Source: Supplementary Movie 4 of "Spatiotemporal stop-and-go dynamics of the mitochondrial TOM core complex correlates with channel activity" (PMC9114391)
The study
The authors purify the TOM core complex (TOM-CC), the general protein import pore of the mitochondrial outer membrane, from the fungus Neurospora crassa. They place it in artificial lipid membranes (droplet interface bilayers) resting on a thin agarose hydrogel and use TIRF microscopy to study its lateral movement and channel activity. No cells are filmed.

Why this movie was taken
Most of their recordings locate TOM-CC through calcium flux, using the dye Fluo-8. In this independent set of experiments TOM-CC was instead covalently labelled with the dye Cy3, so a spot reports the position of labelled protein rather than ion flux. Left: fluorescence in false colour, with boxes and the authors' text labels on tracked spots. Right: positions and paths of those spots; the meaning of the green and yellow is not stated for this movie. The exact agarose type and frame rate are also not stated. The clock runs from 00:00 to 59:06 s, apparently seconds and hundredths. Scale bar 5 µm.

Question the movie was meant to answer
How do individual Cy3-labelled TOM-CC molecules behave laterally in the membrane over about one minute?

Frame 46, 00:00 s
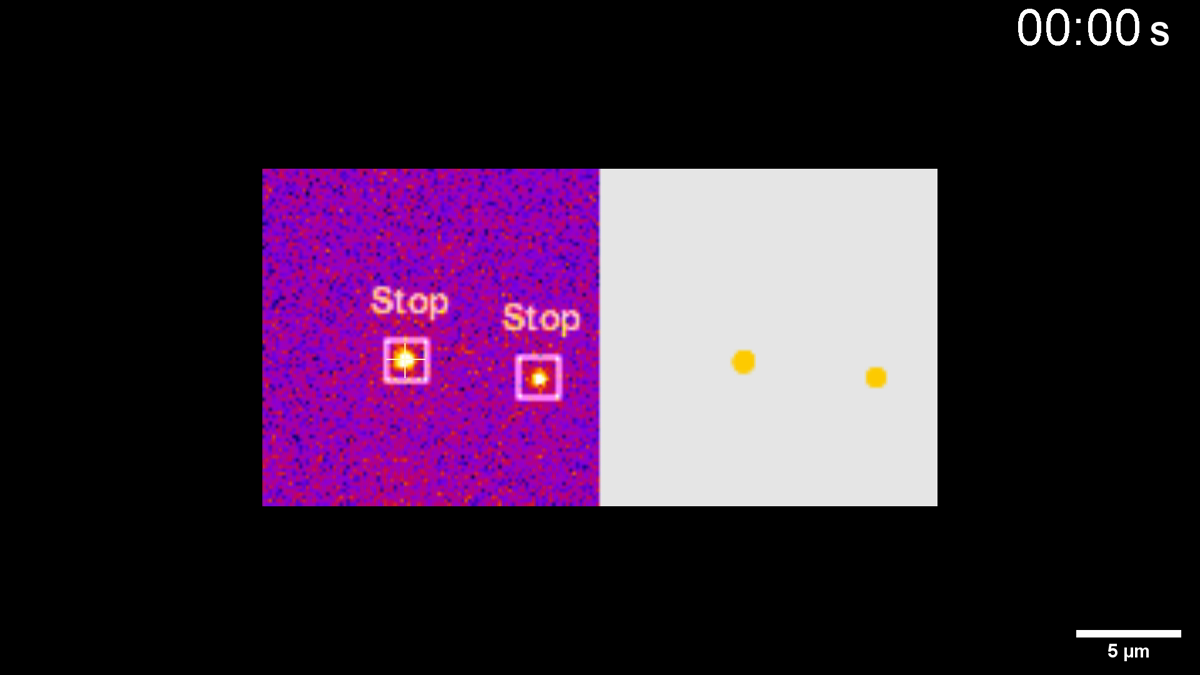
TOM-CC is the pore through which nearly all nuclear-encoded mitochondrial proteins cross the outer membrane. From other work, its core is two Tom40 β-barrels bridged by two Tom22 helices, with the small subunits Tom5, Tom6 and Tom7 around them (PMC12648644). Tom22 spans the membrane once and extends domains into the water on both sides, helping to receive presequences and pass them on. Here the purified complex sits in a lipid bilayer without cytosol, other mitochondrial proteins or a membrane potential, so any movement should come from thermal diffusion in the lipid, and any arrest from contacts among complexes or with the agarose just below, perhaps through a protruding Tom22 domain.

Two labelled particles are present about 6.5 µm apart, too far for direct contact with each other. Cy3 reports where the protein is, not whether its pores are open. Each particle forms a compact spot, and the authors mark both "Stop", meaning they class them as halted at the start; a single frame cannot show that, and no path has built up yet. One spot is brighter, possibly because it carries more dye or more than one complex. The test is whether each particle stays put, diffuses freely or switches between the two.

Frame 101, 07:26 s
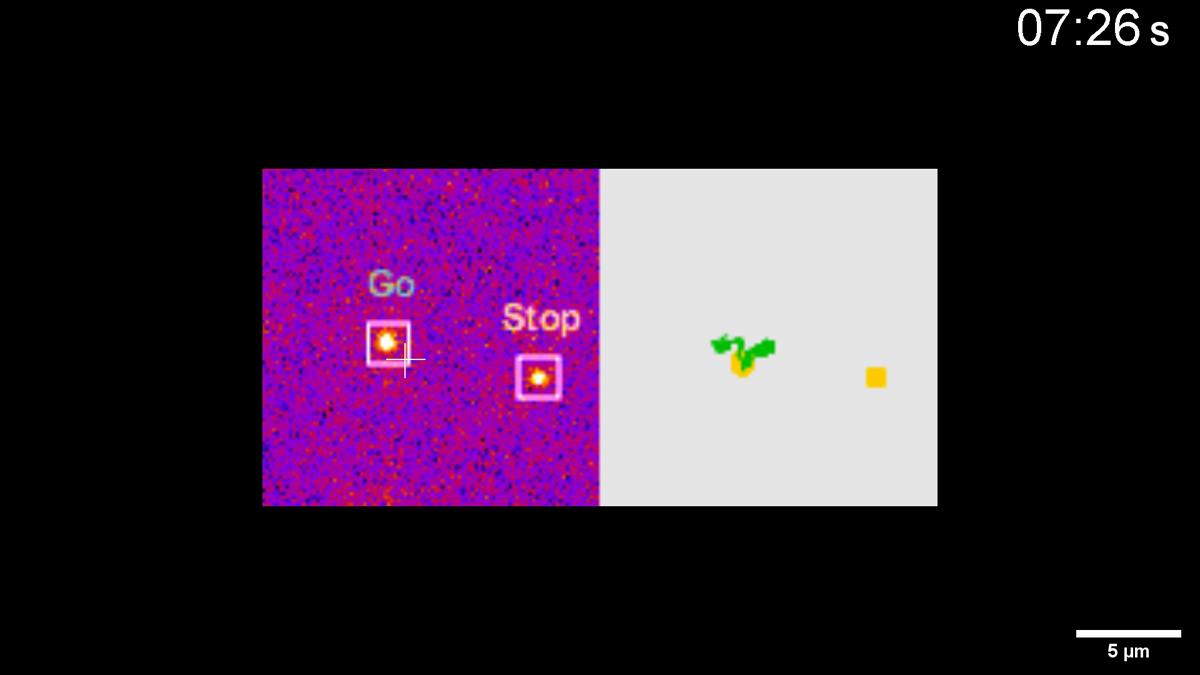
The brighter TOM-CC particle has switched from arrested to mobile, while its neighbour has stayed trapped. For the first 3.4 s it keeps to one spot within 0.1 µm, which supports the authors' "Stop" label. It is marked "Go" at 3.5 s and is already 0.5 µm away by 3.8 s. It wanders about 1.7 µm to one side, doubles back across its starting point and ends about 1.2 µm away, with its path spanning nearly 3 µm. Such reversals fit thermal diffusion in the lipid rather than directed transport. Because the other particle does not shift, stage drift cannot explain the movement, although an anchored complex could resist a flow of lipid.

The protein probably came loose from a weak, reversible contact with the agarose, perhaps through Tom22. From about 5.1 to 6.1 s it lingers within 0.5 µm of the old site, passing as close as 0.1 µm, and then leaves again. Meeting the site therefore need not mean firm recapture, though a very brief contact is possible. No labelled spot remains at the original site while the particle is away, so it did not visibly separate from a labelled partner, although an unlabelled one would be invisible. Cy3 cannot show whether pore opening changed with the release.

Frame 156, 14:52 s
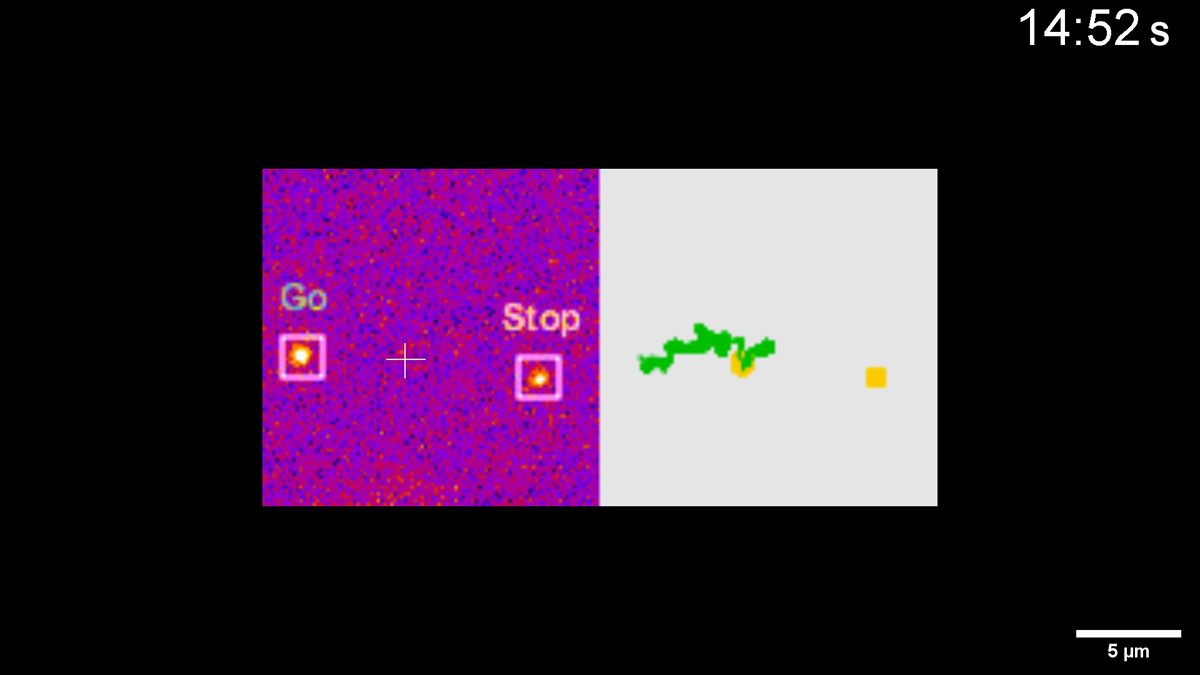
The released TOM-CC particle stays mobile for the whole interval and spreads farther across the bilayer, while its neighbour stays trapped within the precision of the tracking. The mobile particle ends about 4 µm from where it was at 7.4 s and about 5 µm from its release site. It advances unevenly, gaining only about 0.7 µm between 9.9 and 12.3 s and then about 2 µm in the next 1.2 s. It next slips back by over 1 µm before moving out again. That suits thermal diffusion at roughly 0.2 µm²/s, plausible for a membrane protein in fluid lipid, though one short path gives only a rough estimate.

The net motion is unusually one-sided, which chance can produce in a short random walk; a flow of lipid, which an anchored neighbour could resist, is not excluded. The two particles' contrasting behaviour in the same bilayer makes local anchoring, probably to the agarose, more likely than a generally stiff membrane. The neighbour's Cy3 signal drops by almost a fifth near 7.8 s and stays lower without any shift in position, which fits bleaching of some of its dye and not release. No re-arrest of the mobile particle is seen yet.

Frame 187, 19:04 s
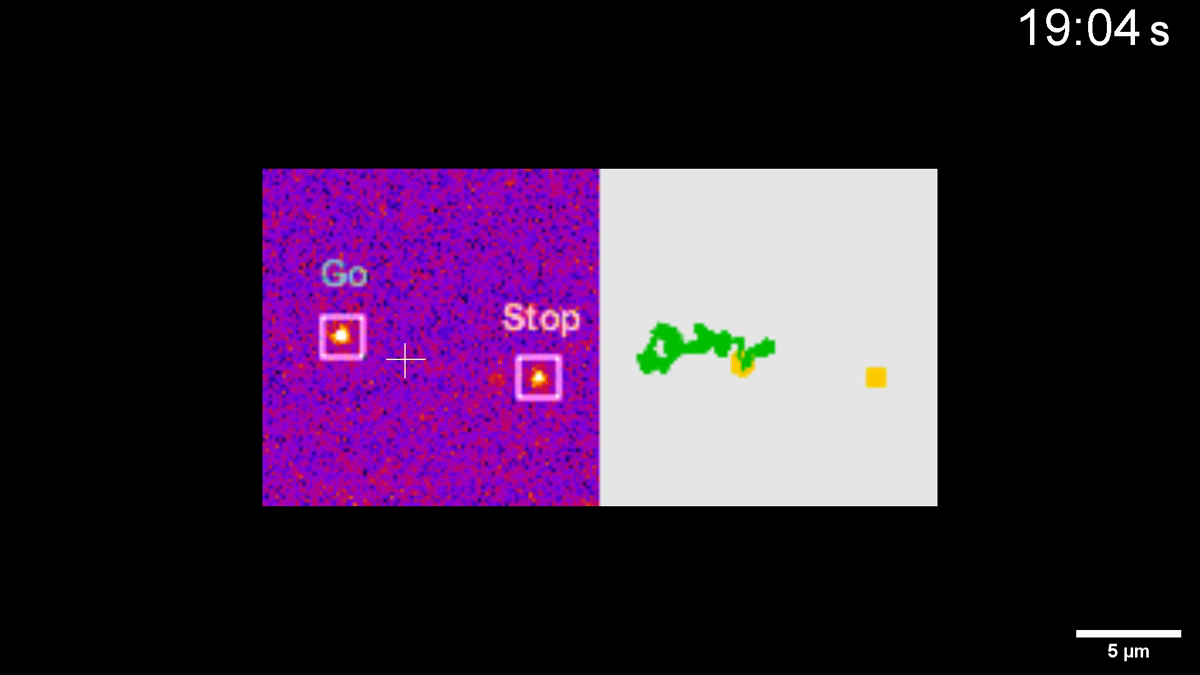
The mobile TOM-CC particle turns back toward its release site while its neighbour stays anchored. It first moves sideways and then back, a net shift of just under 2 µm by 16.5 s, and comes within about 2.8 µm of the release site near 17.3 s, where its path closes a loop onto membrane it crossed earlier. From then until 19.1 s it swings to and fro without settling, ending about 3.2 µm from the release site instead of 5 µm.

This reversal weakens the idea that a steady lipid flow caused the earlier one-sided movement, and fits a random walk. Its steps give roughly 0.4 µm²/s, somewhat above the previous interval but within the spread expected of a short walk. Its small net displacement after 17 s comes from reversals, since the individual steps stay as large as before, so there is no sign of a weak hold. Its return over the same membrane without stopping suggests that trapping sites are sparse, or that capture does not follow every encounter.

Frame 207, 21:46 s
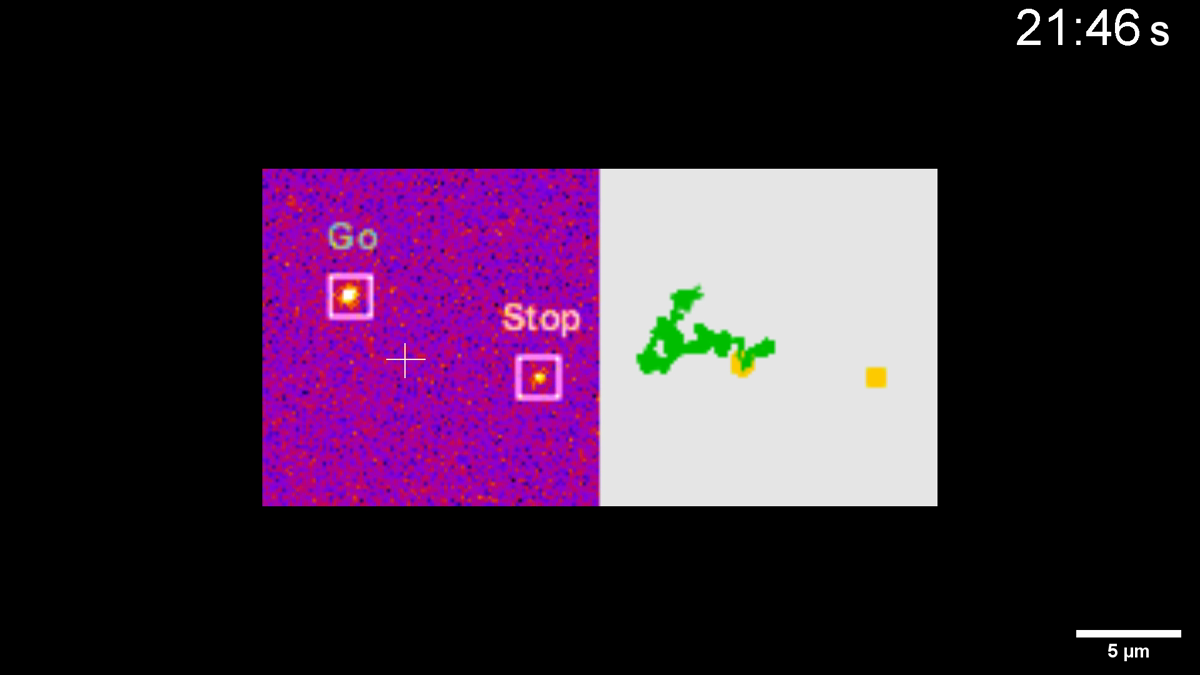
The mobile TOM-CC particle crosses fresh membrane, roughly at right angles to its first outward path, while its neighbour remains held in place. It covers about 2 µm in the first second, slows briefly, jogs sideways by about 1 µm in under half a second, then largely doubles back before a last shift. It ends about 2 µm from where it began and 4.1 µm from its release site. Its earlier track shows no preferred heading and the turns continue here, again favouring thermal diffusion over steady flow.

These steps give about 0.3 to 0.4 µm²/s, as in the interval before, so nothing suggests that the lipid or protein changed. The neighbour sits in the same bilayer throughout without shifting by more than about 0.1 µm, which keeps the cause of its arrest local to it.

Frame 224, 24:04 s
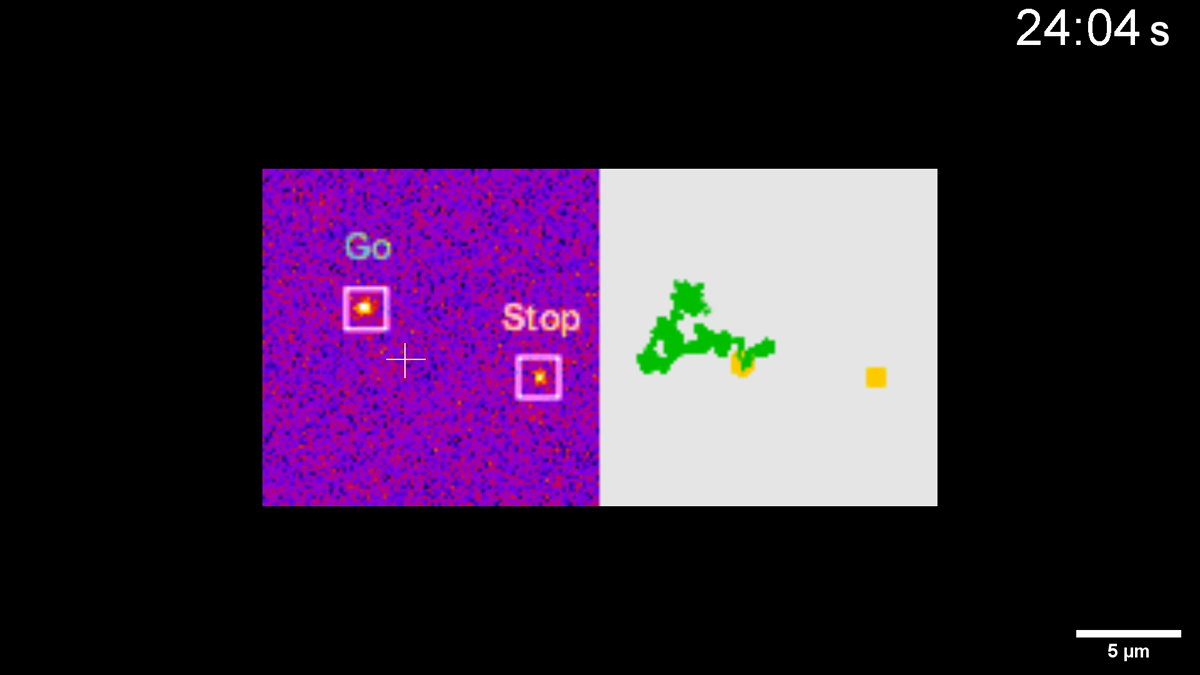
The released TOM-CC particle is still diffusing, but over these 2.3 s it mostly explores one small patch of membrane, while its neighbour stays anchored. It moves outward for about 0.8 s, reverses and travels roughly 1.6 µm back in the next 0.7 s, then steps to and fro, mostly by 0.3 to 0.6 µm at a time. It ends only about 1 µm from where it began and 3.2 µm from its release site, and its path thickens into a cluster about 2 µm wide.

Repeated visits to the same area are normal for a random walk in two dimensions, so the cluster does not by itself show a corral. The steps give about 0.3 µm²/s, little changed from before, so the particle is not slowing toward arrest. If its brightness reflects more than one complex, it could still move freely, because in a fluid membrane that is not tightly coupled to a support, diffusion falls only logarithmically with protein size (PMC6023006).

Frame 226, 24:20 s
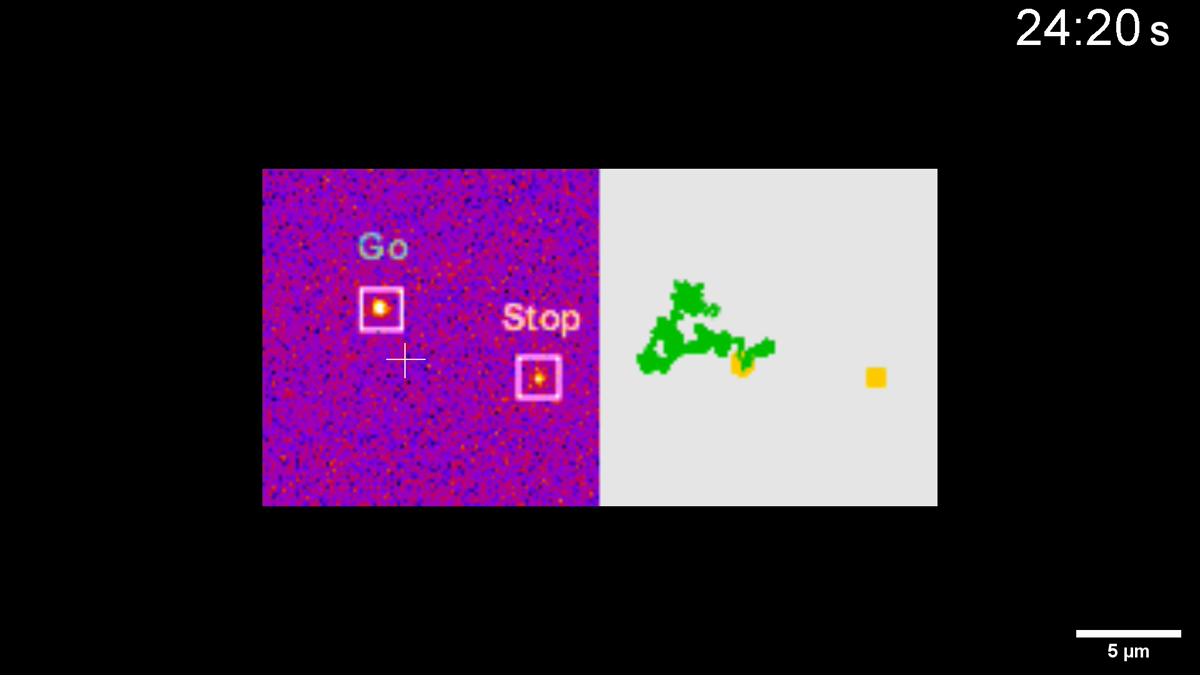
The released TOM-CC particle is still diffusing. In about 0.27 s it moves roughly 0.7 µm in two successive steps in the same direction, ending about 2.8 µm from its release site. Its path now pokes slightly beyond the dense patch it had been exploring, which weakly counts against a corral with its boundary there. The neighbour remains held in place.

Displacements of this size give about 0.3 µm²/s, as before, and two steps the same way are common by chance, so they do not imply flow or directed motion. The small changes in Cy3 brightness look like flicker and do not indicate that labelled complexes joined or separated.

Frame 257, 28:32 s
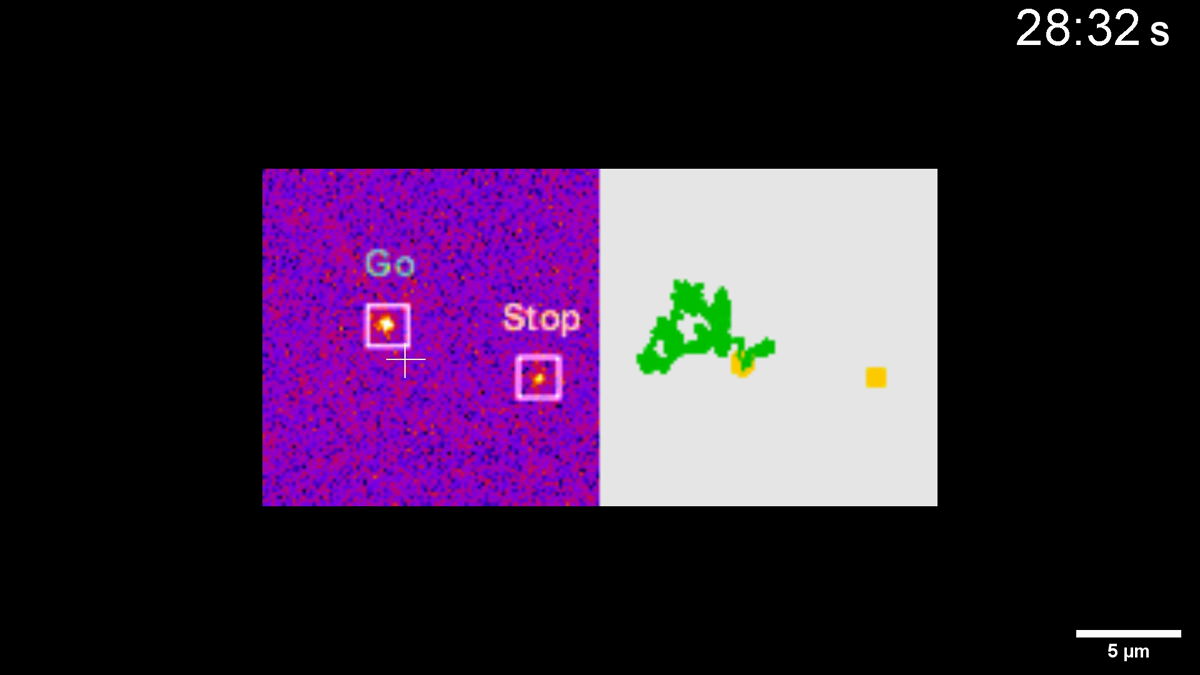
The released TOM-CC particle is still diffusing, and it has now wandered back toward its release site while its neighbour stays trapped. Over 4.2 s it moves outward by about 0.7 µm, reverses near 25.8 s, returns about 2 µm to within roughly 1.8 µm of the release site, then hovers near there and ends about 2 µm from it. The return joins the path it took on its first excursion, closing a second loop around unvisited membrane.

Its steps give about 0.3 µm²/s, falling to 0.2 over half-second spans because several steps cancel, so there is no sign of slower diffusion or a transient hold. Crossing out of the dense patch and rejoining older track further weakens the corral idea. Reaching previously visited membrane without being captured again fits sparse trapping sites or inefficient capture. Approaching the release site need not mean attraction, because a two-dimensional random walk often revisits old ground. The neighbour's Cy3 signal flickers, with no sign of release.

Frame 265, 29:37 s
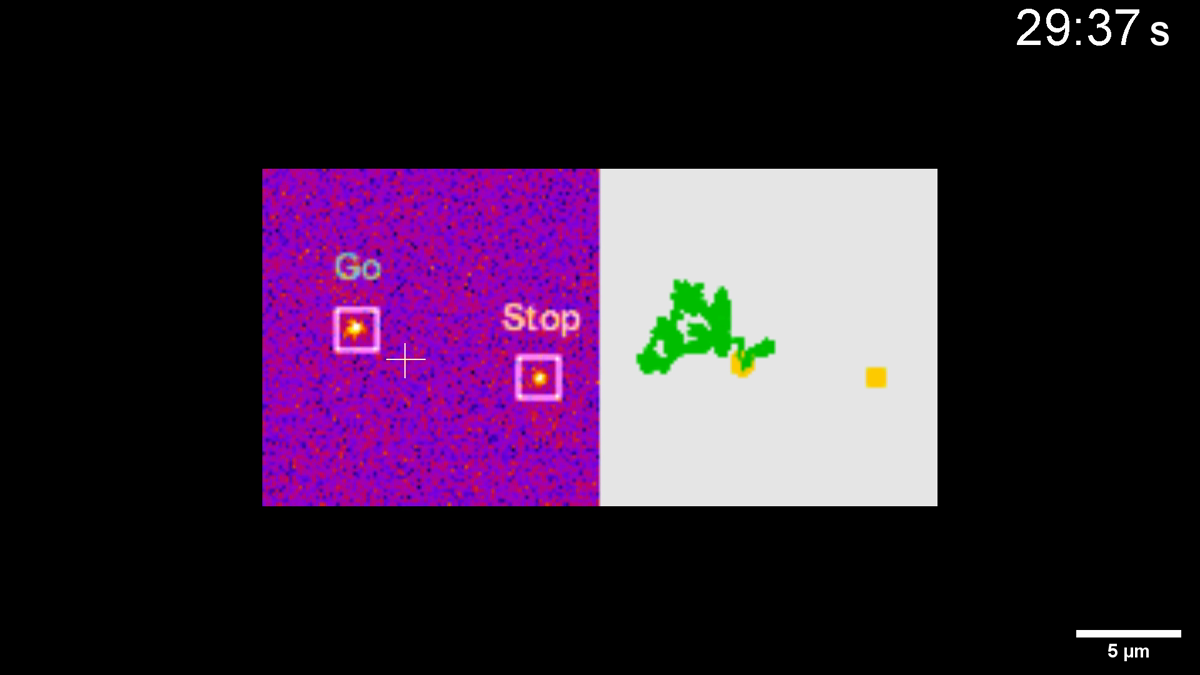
The released TOM-CC particle is still diffusing and now cuts into the unvisited membrane enclosed by its second loop, while its neighbour stays trapped. Over 1.1 s it first slips about 0.7 µm, coming within 1.5 µm of its release site, and slows. It then turns away and covers about 1.4 µm in under 0.3 s before nearly pausing, ending about 1.5 µm from where it began and 2.8 µm from its release site.

Because its new track fills part of the enclosed gap, at least that part of the membrane is open to it. The gap was therefore probably missed by chance and is unlikely to be an obstacle such as an agarose contact that excludes the protein.

Its steps give about 0.3 to 0.45 µm²/s, in line with the intervals before. The final small step is too brief to call re-arrest. The neighbour's Cy3 signal flickers without any lateral shift, so its anchor has held for almost 30 s.

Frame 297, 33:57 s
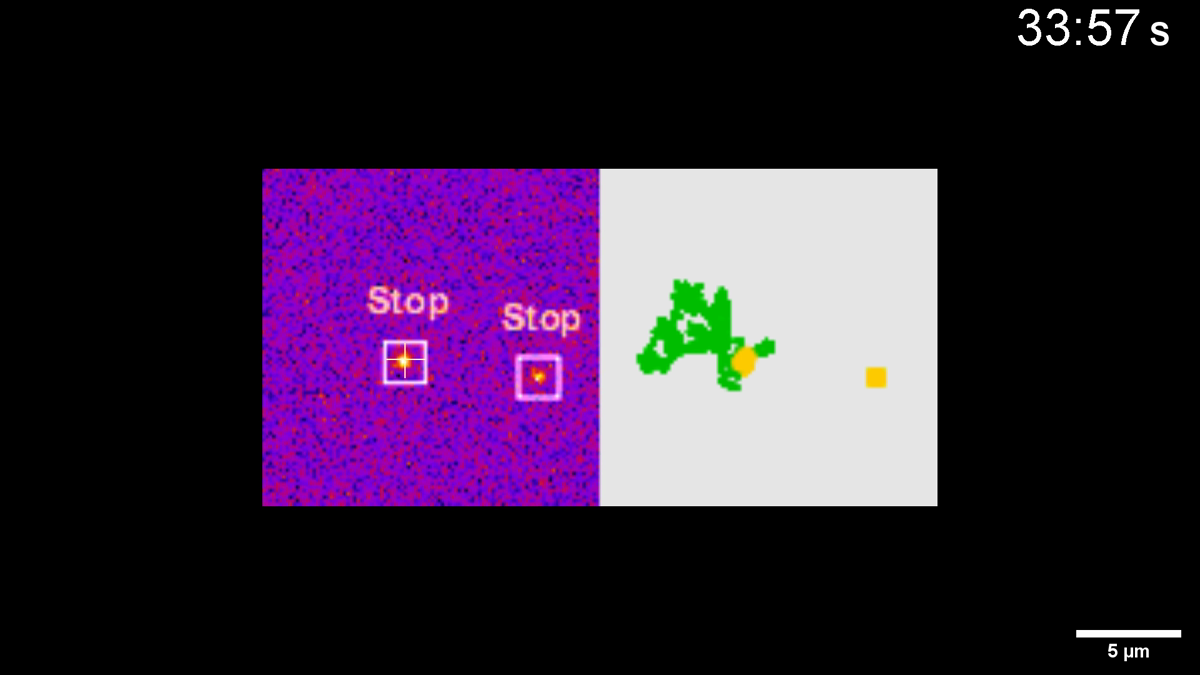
The mobile TOM-CC particle appears to have been recaptured at its own release site after about 30 s of diffusion, while its neighbour stays trapped. It approaches to about 0.6 µm by 31.5 s, swings past to 1.3 µm, passes within 0.2 µm at 33.1 s without stopping, and slips out to 0.8 µm before coming back. At 33.95 s it coincides with the original site to within tracking precision and is marked "Stop". Because it misses first, and its steps (roughly 0.3 µm²/s) match earlier diffusion, a long-range pull seems unlikely. Probably it met the site by chance and was held by a short-range contact that does not catch it on every pass.

Stopping twice at one place suggests a fixed trap, perhaps an agarose feature gripping a protruding Tom22 domain, although an immobile unlabelled complex could also serve. So far only one position falls on the site, so a chance crossing remains possible until it is seen to persist. Cy3 cannot show whether the pore closed on capture.

